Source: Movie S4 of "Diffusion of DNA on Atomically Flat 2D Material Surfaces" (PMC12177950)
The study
The authors put fluorescently labelled single-stranded DNA (ssDNA) on freshly exfoliated, untreated flakes of hexagonal boron nitride (hBN), an atomically flat 2D crystal, and study how single molecules interact with the surface, using microscopy and simulations. No cells are involved.

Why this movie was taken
It is one of four fluorescence movies with ssDNA of different lengths; this one is the 100 nt strand. Wide-field epifluorescence, 532 nm excitation, 60x water objective, EMCCD camera, in Tris buffer with 50 mM NaCl at room temperature. Single grayscale panel; bright spots report the dye (Cy3) on the DNA. The DNA concentration for this movie is not stated. Recording used 100 ms frames; the printed clock, apparently min:s, runs from 00:00 to 00:50 over 255 frames, about 0.2 s per movie frame. Scale bar 10 µm.

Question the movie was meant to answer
How do individual 100 nt ssDNA molecules behave on the hBN surface over time, and does this differ from other lengths?

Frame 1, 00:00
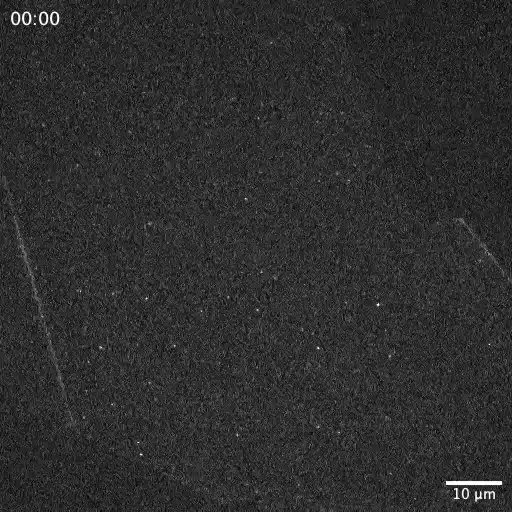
Single 100 nt DNA strands are resting on, or moving slowly over, hBN in salty buffer. Each strand is a flexible, negatively charged chain only nanometres across, so its Cy3 appears as a diffraction-limited spot that gives position but not shape. On related 2D crystals, bases lie flat against the surface through stacking and van der Waals contact, while the phosphates face water. A 100 nt strand has many such contacts, each breaking and re-forming thermally. hBN is an insulator and, unlike graphene, does not strongly quench nearby dyes.

The movie asks whether those contacts pin a strand, let it slide along the crystal, or let it return to solution. Dye bleaching or blinking could look like desorption.

At the start, coverage is sparse: a few dozen distinct spots, mostly well separated, lie over the flake. Their compactness means these molecules stayed nearly in place during the 100 ms exposure, since a free strand would cross micrometres and blur into background. One frame cannot separate fixed from slowly moving strands. Two straight, faint lines, tens of micrometres and roughly ten micrometres long, are probably flake edges, steps or wrinkles, where DNA may collect, although scattering or intrinsic emission could also contribute.

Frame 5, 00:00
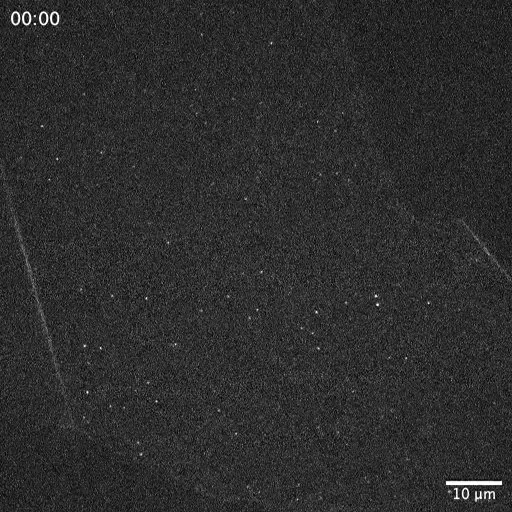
Over this first second, the surface holds some strands in place while others come into or drop out of view. Several, including the brightest, shift by no more than about 0.2-0.3 µm, far less than a free 100 nt chain would travel. Many simultaneous base-surface contacts probably explain this, since losing one leaves the rest holding, although a surface defect could also trap a strand.

Elsewhere, a new spot appears about 1.6 µm from the brightest strand, which itself does not move, and then remains. Others last one to three frames before fading. These could be strands landing and leaving or making long hops, but Cy3 blinking would look similar. No strand yet shows a clear track of continuous sliding.

Nearly all the strands lie within a slightly brighter area bounded by the two lines and fainter outlines. This strengthens the reading of the lines as flake edges and suggests that DNA prefers hBN to the surrounding substrate.

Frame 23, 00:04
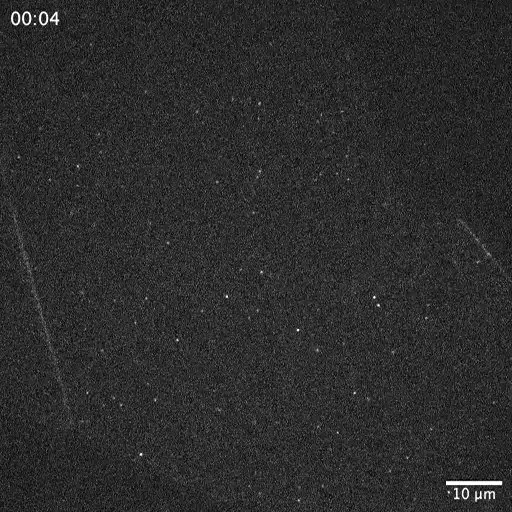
The 100 nt strands are both pinned and creeping: about a third of the trackable ones stay within 0.2 µm for these three to four seconds, while about a quarter wander more than 0.4 µm. The brightest strand moves only about 0.2 µm, and the strand at the lower edge does not measurably move. Its opposite is a strand in the lower left of the flake, which travels about 1.1 µm in small successive shifts, and another below centre that covers about 0.7 µm. Such motion is a slow slide or a chain of short hops, because a strand 60-70 nm long when stretched must move bodily to go that far. Base contacts that break and re-form, with pauses at surface defects, would probably produce both behaviours.

The brightest strand's neighbour shifts about 0.5 µm. Several spots dim or vanish and return nearly in place, which favours Cy3 dark states on bound strands over departure, although repeated binding at a sticky defect would look similar.

Some spots have left view, including one beside the strand at the lower edge; release or bleaching could explain each. New spots appear elsewhere, so no wholesale loss is evident yet.

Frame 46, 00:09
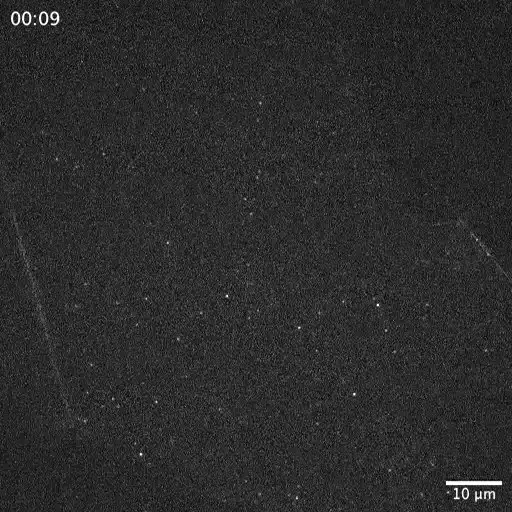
The 100 nt strands keep creeping across the hBN while their Cy3 switches on and off. Near the flake's centre, two strands that brighten and fade also travel 0.7-0.8 µm in about four seconds, each through many small shifts, while a third beside them stays within about 0.1 µm and flickers. Elsewhere, two more strands advance 0.6-0.8 µm. About a third of the trackable strands wander more than 0.4 µm in this interval, and another third stay within 0.2 µm. The same crystal therefore holds some strands and lets others move, probably because local defects trap them unevenly.

The brightest strand, near the lower edge, holds both position and signal, so the stage is not drifting. Others fade for a second or more and return within 0.1-0.2 µm. Cy3 dark states on bound strands explain this most simply, with fresh binding at sticky defects as an alternative. Emitters in the crystal are less likely, because untreated hBN in pure water showed no visible emission under similar excitation (PMC10533396).

Flickering points lie on the right-hand flake edge, which suggests that edges may trap DNA.

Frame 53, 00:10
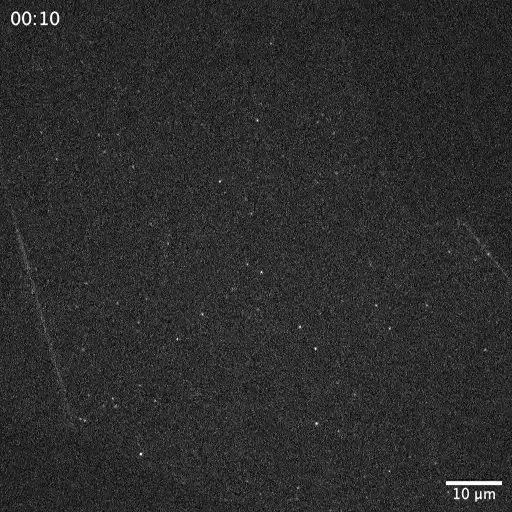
The 100 nt strands stay bound while their brightness switches, so intensity alone is a poor measure of desorption. The bright strand in the lower right of the flake holds its position for over a second, then loses most of its signal within about 0.2 s, yet a faint spot remains there. A neighbour, barely visible at first, brightens in place, and a third drops out and returns within about 0.2 µm. Changes in the Cy3 environment or blinking probably explain this; losing one of several dyes or bound strands is also possible.

Another strand beside these advances roughly 0.7 µm, apparently in small successive shifts. This favours short surface steps over a single hop for this molecule, though it is dim and poorly localised.

Near the flake's centre, a compact spot appears about 2.7 µm from a neighbour that remains visible, so it probably landed or switched on rather than jumping from there. A brief haze nearby may be a strand moving during exposure.

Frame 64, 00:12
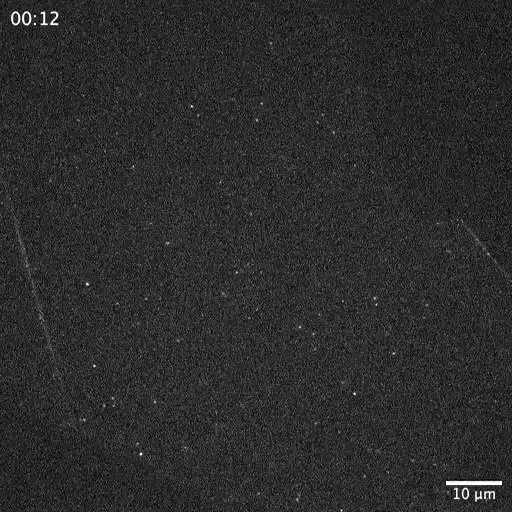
The 100 nt strands switch in brightness, and some creep at the same time, over these two seconds. One strand near the lower right of the flake starts almost dark, brightens within about half a second and then holds its place to the end. A neighbour about 8 µm away dims, flares near 00:12 and dims again in place; another site lights, fades and relights within about 0.3 µm.

Two dimmer strands move instead. One beside the left edge covers roughly 0.8 µm, and one near the lower right shifts one way and then back by about 0.6-0.8 µm. The reversal fits an undirected thermal walk along the crystal rather than flow or drift, which would carry all strands the same way.

Cy3's usual isomerisation is far faster than a 100 ms exposure and would mainly lower average brightness. Swings lasting up to a second probably need longer dark states or slow changes in how the dye contacts the crystal. Repeated binding at sticky sites still fits.

Near the centre, a steady strand fades while a spot about 4 µm away brightens, but both are faintly visible together, so this was no jump. Bound numbers show no clear loss.

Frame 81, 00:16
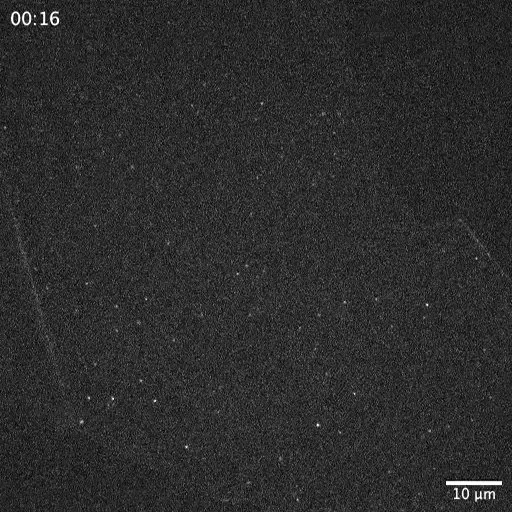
The hBN surface still pins some 100 nt strands, but its steadiest has now gone dark while others wander. Near the flake's lower edge, that strand stays fixed until about 00:13, is dimmer at 00:14 and is missing soon after. A neighbour about 1.8 µm away brightens as it fades, but both are visible together, so the strand did not jump there. The neighbour is also dark by the end of 00:15. Each may have bleached, entered a long dark state or desorbed, and absence alone cannot distinguish these.

The bright strand at the lower right drops out for two frames near 00:15, returns at full brightness in the same place within 0.1 µm, and then dims. So exact a return favours a Cy3 dark state on a bound strand.

Meanwhile, more than a quarter of the trackable strands move over 0.4 µm. One left of centre creeps about 0.8 µm in 3.4 s through small shifts while staying visible, which a pair of fixed, switching sites would not do so smoothly.

Two faint strands nearer the lower edge become bright by 00:16, so there is no clear net clearance.

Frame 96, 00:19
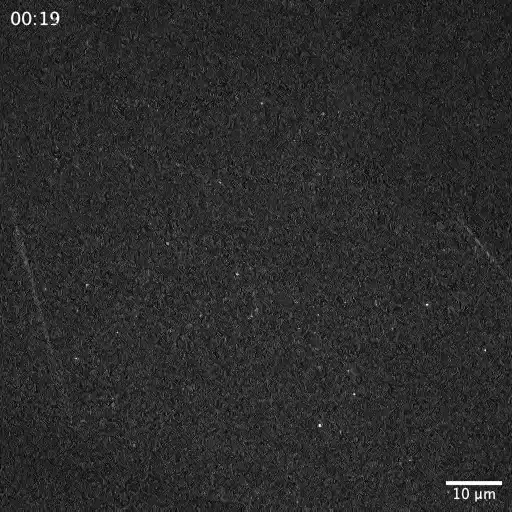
The 100 nt strands now show the full range from pinned to creeping. The strand nearest the flake's centre keeps its place to within about 0.1 µm, and so does the bright strand at the lower right that blinked earlier. Another strand near it, closer to the lower edge, dims, recovers, dims again and is bright at 00:19, by then about 0.4 µm away; it can be followed through intermediate positions, so it moved by small steps. Left of centre, a dimmer strand creeps about 1.2 µm in under three seconds, and one beside the left edge about 0.7 µm. Since their neighbours stay still, this is motion of single strands along the crystal, not drift.

Near the lower edge, a faint site flares strongly near 00:18 and fades within about half a second without moving. Another that brightened at 00:16 disappears, returns and disappears again within about 0.3 µm. Such relighting again favours long dark states of bound Cy3, although repeated binding would fit.

Many dim strands seem missing at 00:19, but this frame is more heavily compressed and several were visible at 00:18, so their loss is not evidence of mass desorption.

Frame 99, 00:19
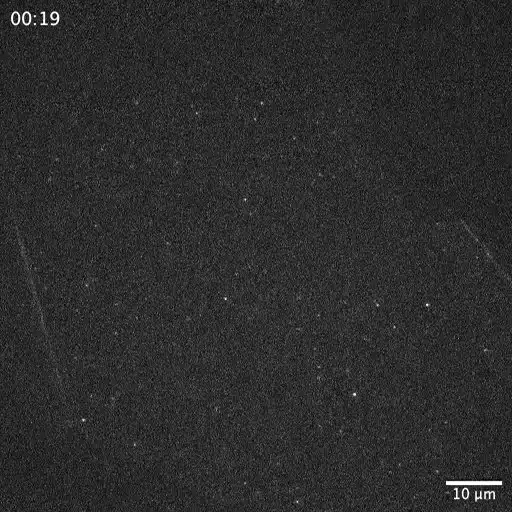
The 100 nt strands hold their sites while their light changes, over only about 0.6 s. The strand at the lower right and one farther right stay bright and still; their apparent brightening from 00:19 is mostly recovery from the compressed frame, as is the return of many dim strands almost at once. Near the lower edge, the brightest strand loses about half its signal within about 0.2 s and more after that, yet a weak trace persists in place, favouring a dark or dim Cy3 state over release. Other sites flare for one frame and leave a trace.

The strand nearest the centre fades, and for one frame a faint smear several micrometres long extends from its site. Two dim strands already lie along that line, so they could produce the smear without fast motion. A bright spot then appears about 5 µm away on the other side. That spot was already faintly lit while the central strand still shone, so the two are separate strands and a jump between them is ruled out. A weak trace remains at the old site, which again fits Cy3 dimming on a bound strand.

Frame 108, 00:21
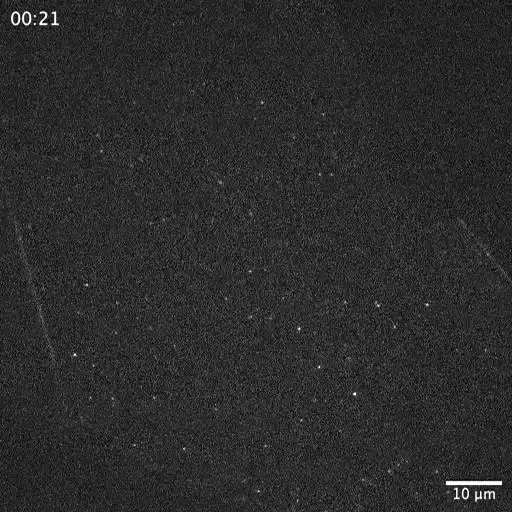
Most 100 nt strands stay near their sites over this 1.4 s while their Cy3 signals rise and fall, but one patch of the crystal also carries something much faster. Right of the lower centre, blurred, uneven glows several times wider than the compact spots come and go, about ten times denser there than over the rest of the flake. One glow tightens into a compact spot for a single frame near 00:20 and blurs again. A molecule that roams within one exposure and briefly sticks would look like this; it may be a weakly held strand, a shorter fragment or free dye, possibly kept inside a terrace by step edges.

The brightest strand, at the lower right, and another farther right hold to about 0.1 µm. Nearer the centre, one strand dims near 00:20, recovers in place and dims again, leaving a trace. Dark states of bound Cy3 explain this best. A few strands shift 0.4-0.6 µm.

Two others brighten from faint spots and stay lit, so they probably did not just land. Beside the left line, one strand fades while another, about 12 µm away, brightens; they overlap in time, which argues against a jump.

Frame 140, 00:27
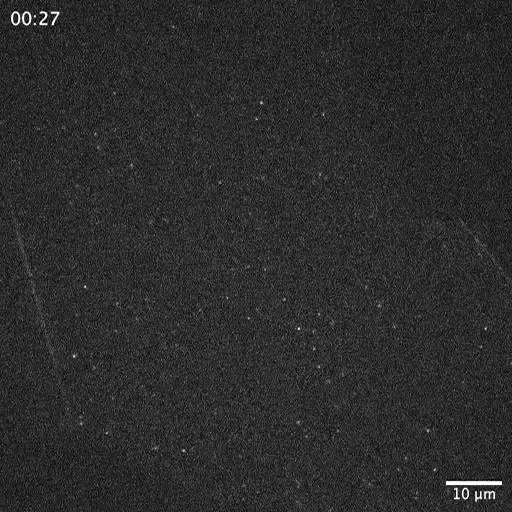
The hBN surface keeps presenting 100 nt strands at the same sites, although several stay dark for seconds, while others creep between frames. One strand in the lower middle of the flake goes dark near 00:22, is missing until 00:26, then shines again at 00:27 within about 0.1 µm. Off times this long are plausible for a bound dye: ATTO647N on DNA lying on hBN in buffer shows a broad, power-law spread of dark times, probably from charge traps in the crystal (PMC13195644). Whether Cy3 behaves alike is unknown, and fresh binding at a sticky defect remains possible.

Its neighbour, about 8 µm away, stays within about 0.1 µm for the whole six seconds while flickering. The brightest strand holds until 00:23, goes dark by 00:24, and shows again for three frames near 00:26 at exactly its old place, so it was probably dark rather than released.

More than a third of the trackable strands move over 0.4 µm here. One in the upper right of the flake wanders about 1 µm, backtracking on the way, and another above the lower edge about 0.8 µm. Blurred, fast signals also continue in the patch right of the lower centre. There is no clear net clearance.

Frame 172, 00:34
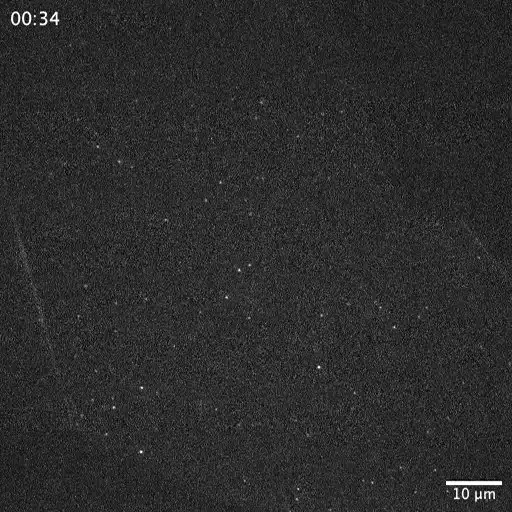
The hBN keeps some 100 nt strands pinned for the full seven seconds while others creep a micrometre or more. In the lower middle of the flake, one strand is faint at 00:27, bright by 00:29, and then stays within about 0.1 µm through 00:34. Such stillness implies surface diffusion at least ten-thousand-fold slower than a free chain of this length; many base contacts or a defect could hold it. By contrast, a strand near the centre, visible throughout most of the interval, advances about 1.2 µm in small steps, and one in the lower middle about 0.8 µm. Over a third of the trackable strands move more than 0.4 µm.

The bright lower-right site, dark since 00:26, lights again at 00:30 in its old place and is gone by 00:34. Near the lower edge, a strand lights at 00:29 about 0.4 µm from where one went dark at 00:15. A partner about 1.2 µm away is lit at the same time, so the two are not one strand shuttling.

Bleaching alone would steadily thin the lit population, but sites keep relighting, so recovery from darkness or new landings must replenish it.

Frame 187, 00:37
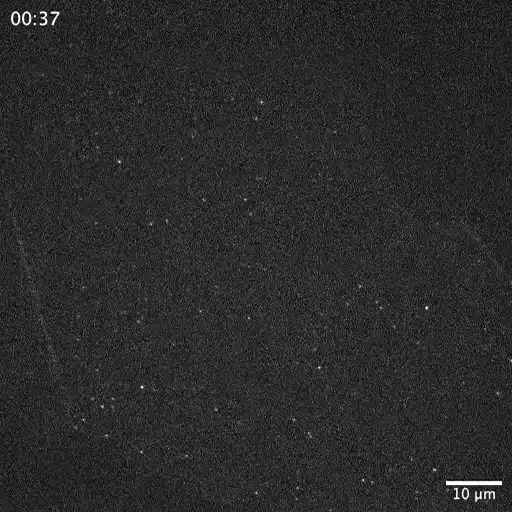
The 100 nt strands again lose and regain signal, most of them near their sites, with no sign of a joint release. In the lower left of the flake, one strand dims at 00:35 and is bright again by 00:37 within about 0.1 µm; a weak trace persists for most of the time in between, favouring a dim Cy3 state over exchange of strands.

Nearer the lower edge, the brightest strand holds still until 00:36, almost vanishes, then shows faintly in place. Its partner, about 1.2 µm away, lights again at 00:35 while the first is still bright, confirming two separate emitters.

Near the centre, three strands fade at different times and are missing by 00:37, while a fourth a few micrometres away stays. Bleaching, release or long dark states remain possible, but staggered losses suggest independent events. Elsewhere, toward the right edge, a faint strand brightens in place to become the brightest.

A few strands creep. One at the foot of the left edge moves about 0.8 µm in three seconds through intermediate positions, and another left of centre by about 0.4 µm, so slow surface motion continues beside the pinned strands.

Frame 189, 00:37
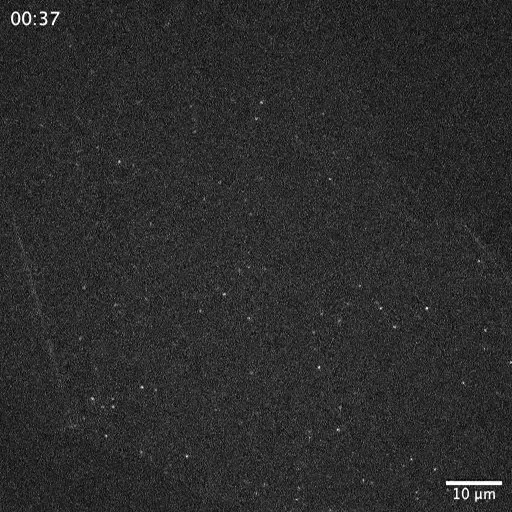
The hBN keeps most 100 nt strands fixed over these 0.4 s while nearby sites switch from frame to frame. The brightest, toward the right edge, stays within about 0.1 µm, as do several dimmer ones across the flake. An interval this short cannot reveal the slow creep seen over seconds.

Near the centre, one strand first shows faintly and then brightens at the same point, so it either landed and stayed or its Cy3 left a dark state. Two sites about 1.7 µm apart also light nearby and dim in place. Another strand, up and to the left, flares for one frame and is gone in the next, too brief to tell a blink from a short visit.

Lower on the flake, a strand appears about 5 µm from one that is fading, but both are visible together, which rules out a simple jump between them. A point near the right-hand line brightens and stays. It lies about 2 µm inside the flake edge, so it is a strand on the open surface rather than evidence of edge trapping.

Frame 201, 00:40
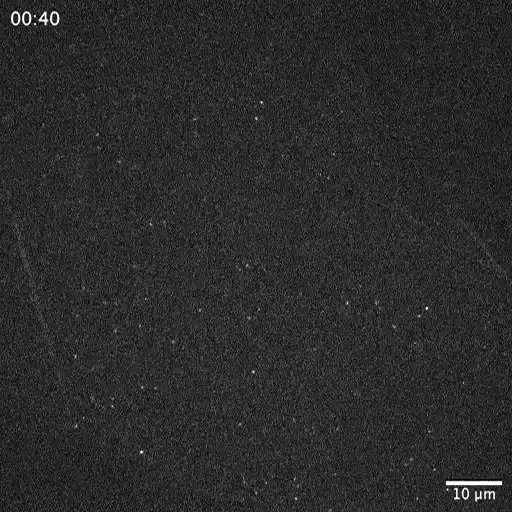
The 100 nt strands stay close to their sites on the hBN while their light is redistributed among neighbours. In the left half of the flake, two pairs, each about 2.5 µm apart, take turns being the brighter member. Each pair is also caught with both members lit, so neither pair can be a single strand shuttling back and forth. Between them, another site flares near 00:39 and fades to a weak trace in place. Dim states of bound Cy3 explain this simply, though rebinding would also fit.

Near the lower edge, the strand that almost vanished at 00:36 brightens again around 00:38 in the same place and remains lit, so it had probably stayed bound while dark. The brightest strand toward the right edge holds within about 0.1 µm. Another, right of centre, pinned there since well before 00:20, shines until 00:38 and is missing by 00:39, through bleaching, release or darkness.

Over these 2.4 s, tracked displacements reach only about 0.5 µm; a strand above the lower edge makes the largest, in small steps. The point just inside the right-hand line, earlier described as staying, is missing at 00:40.

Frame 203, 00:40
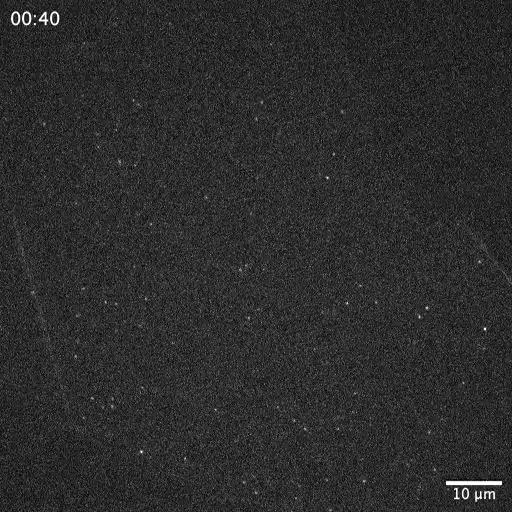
The hBN keeps many 100 nt strands at their sites for these 0.4 s while others switch within a frame or two. In the lower middle of the flake, a bright strand dims and then disappears without measurable movement; bleaching, release or a dark state could explain it. Near the right edge, another site is unlit at first, faint about 0.2 s later and bright by the end. It is already visible while the fading strand still shows, about 40 µm away, so these are separate molecules. It either landed or left a dark state.

Near the centre, three sites within about 4 µm take turns being brightest, and a site right of centre flares for one frame with a weak trace before and after. Such traces favour dim Cy3 states on bound strands, though fixed emitters would look similar.

Single points now light on or beside both lines, but one frame cannot show lasting edge trapping. No strand traces a continuous path.

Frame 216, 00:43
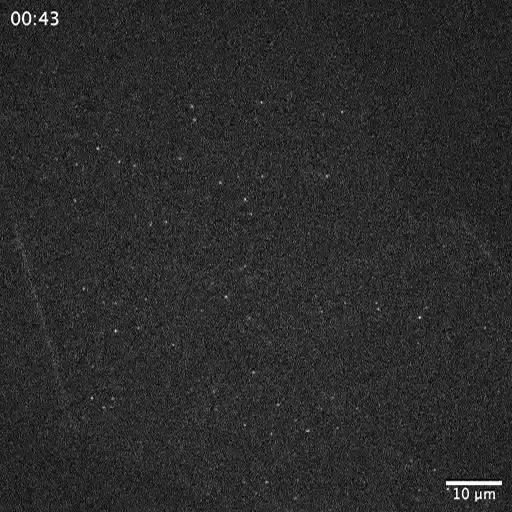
The hBN keeps many 100 nt strands near fixed sites over these three seconds, and their light changes more than their position. Toward the right edge, the two brightest strands weaken after about 00:41, but faint traces stay in place at 00:43, favouring a dim Cy3 state over release. The bright strand near the lower edge instead drops out early and does not return, through bleaching, release or a longer dark state. In the lower middle, another brightens near 00:41 and stays within about 0.2 µm to the end, whether newly landed or out of a dark state. Above the lower edge, two strands about 1 µm apart alternate in brightness, and one of them creeps roughly 0.5 µm.

Left of centre, one site lights, goes dark while a site about 3 µm away shows, then relights within about 0.3 µm. The two are not clearly seen lit together, so a hop out and back cannot be excluded, though independent switching or rebinding is simpler. The point near the right-hand line reappears before fading; it lies about 2 µm inside the edge, so it is better read as a surface site than as edge trapping.

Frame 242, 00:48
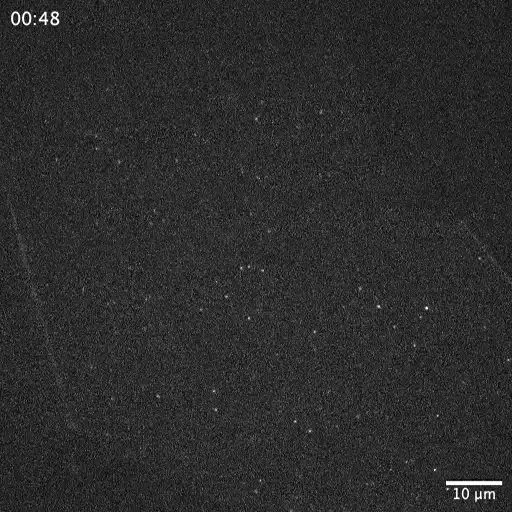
The hBN lets several 100 nt strands creep by a micrometre or more in these five seconds while it pins others. The clearest mover, low in the right half of the flake, covers about 1.4 µm. It can be followed through intermediate positions, slowly at first and then faster, so this is one strand walking along the crystal, not two sites switching. Three others, near the lower edge and left of centre, move about 0.9-1.1 µm. About a third of the trackable strands exceed 0.4 µm, which fits stop-and-go surface diffusion, probably with pauses at defects.

Two strands right around the flake's centre, about 8 µm apart, remain within roughly 0.1-0.2 µm throughout. In the lower middle, another goes dark, relights at 00:44, flickers, flares once more just before 00:48 and is dark again, having crept about 0.7 µm from its position at 00:43. Toward the right, two strands about 2 µm apart swap which is brighter, yet both are visible at 00:43 and 00:48, which excludes one shuttling molecule. The point near the right-hand line relights, but it lies inside the edge and shifts by about 0.6 µm, so it is a mobile strand rather than an edge emitter.

The left of the flake has fewer lit strands at 00:48, but one frame cannot show release.

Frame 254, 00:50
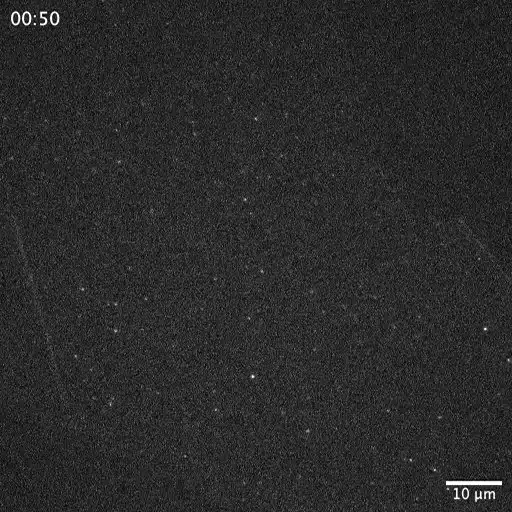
The hBN ends the movie still holding many 100 nt strands near their sites while their light switches and some creep on. In the lower middle, a strand flickers off at 00:48, is bright by 00:49, fades to a trace and is brightest at 00:50, all within about 0.4 µm. Near the right edge, a faint strand brightens almost in place and stays lit. Another, just below centre, stays within about 0.1 µm despite changing brightness. Such traces favour dim Cy3 states, though rebinding still fits. Over the same 2.4 s, a strand toward the right moves about 0.6 µm and one left of centre about 0.4 µm, both by small steps.

Two strands right of centre, about 9 µm apart, fade at slightly different times without moving, so they probably bleached, darkened or left independently. Several sites on the left are lit by 00:50, so the earlier deficit was not mass release.

Over 50 s the number of visible strands falls only by about a tenth, so landing or recovery nearly offsets losses. Individual residence times remain hidden by switching, but slow surface wandering beside pinned strands is clear.

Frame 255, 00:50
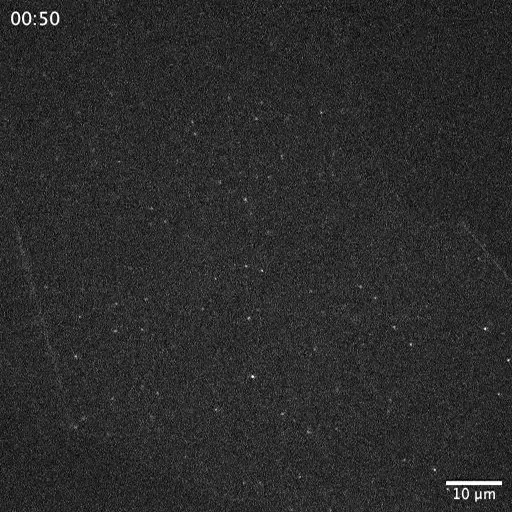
The hBN holds its brightest 100 nt strands in place through these last moments, all within clock 00:50, while dimmer ones switch around them. The strand in the lower middle, two near the right edge and one at the lower right stay within about 0.1 µm, consistent with many base contacts or trapping at a defect.

Just below centre, one strand stays lit while another appears about 2.7 µm away, so the newcomer landed or left a dark state rather than jumping from there. Right of centre, one strand brightens in place and several others come into view nearby, whereas a strand toward the lower right nearly vanishes.

On the left, a strand disappears and a faint one shows about 5 µm away. A hop between them is possible, but independent switching is simpler. Gains and losses remain scattered, with no joint release. Without frames in between, this last pair cannot separate landing from Cy3 recovery, or release from bleaching.

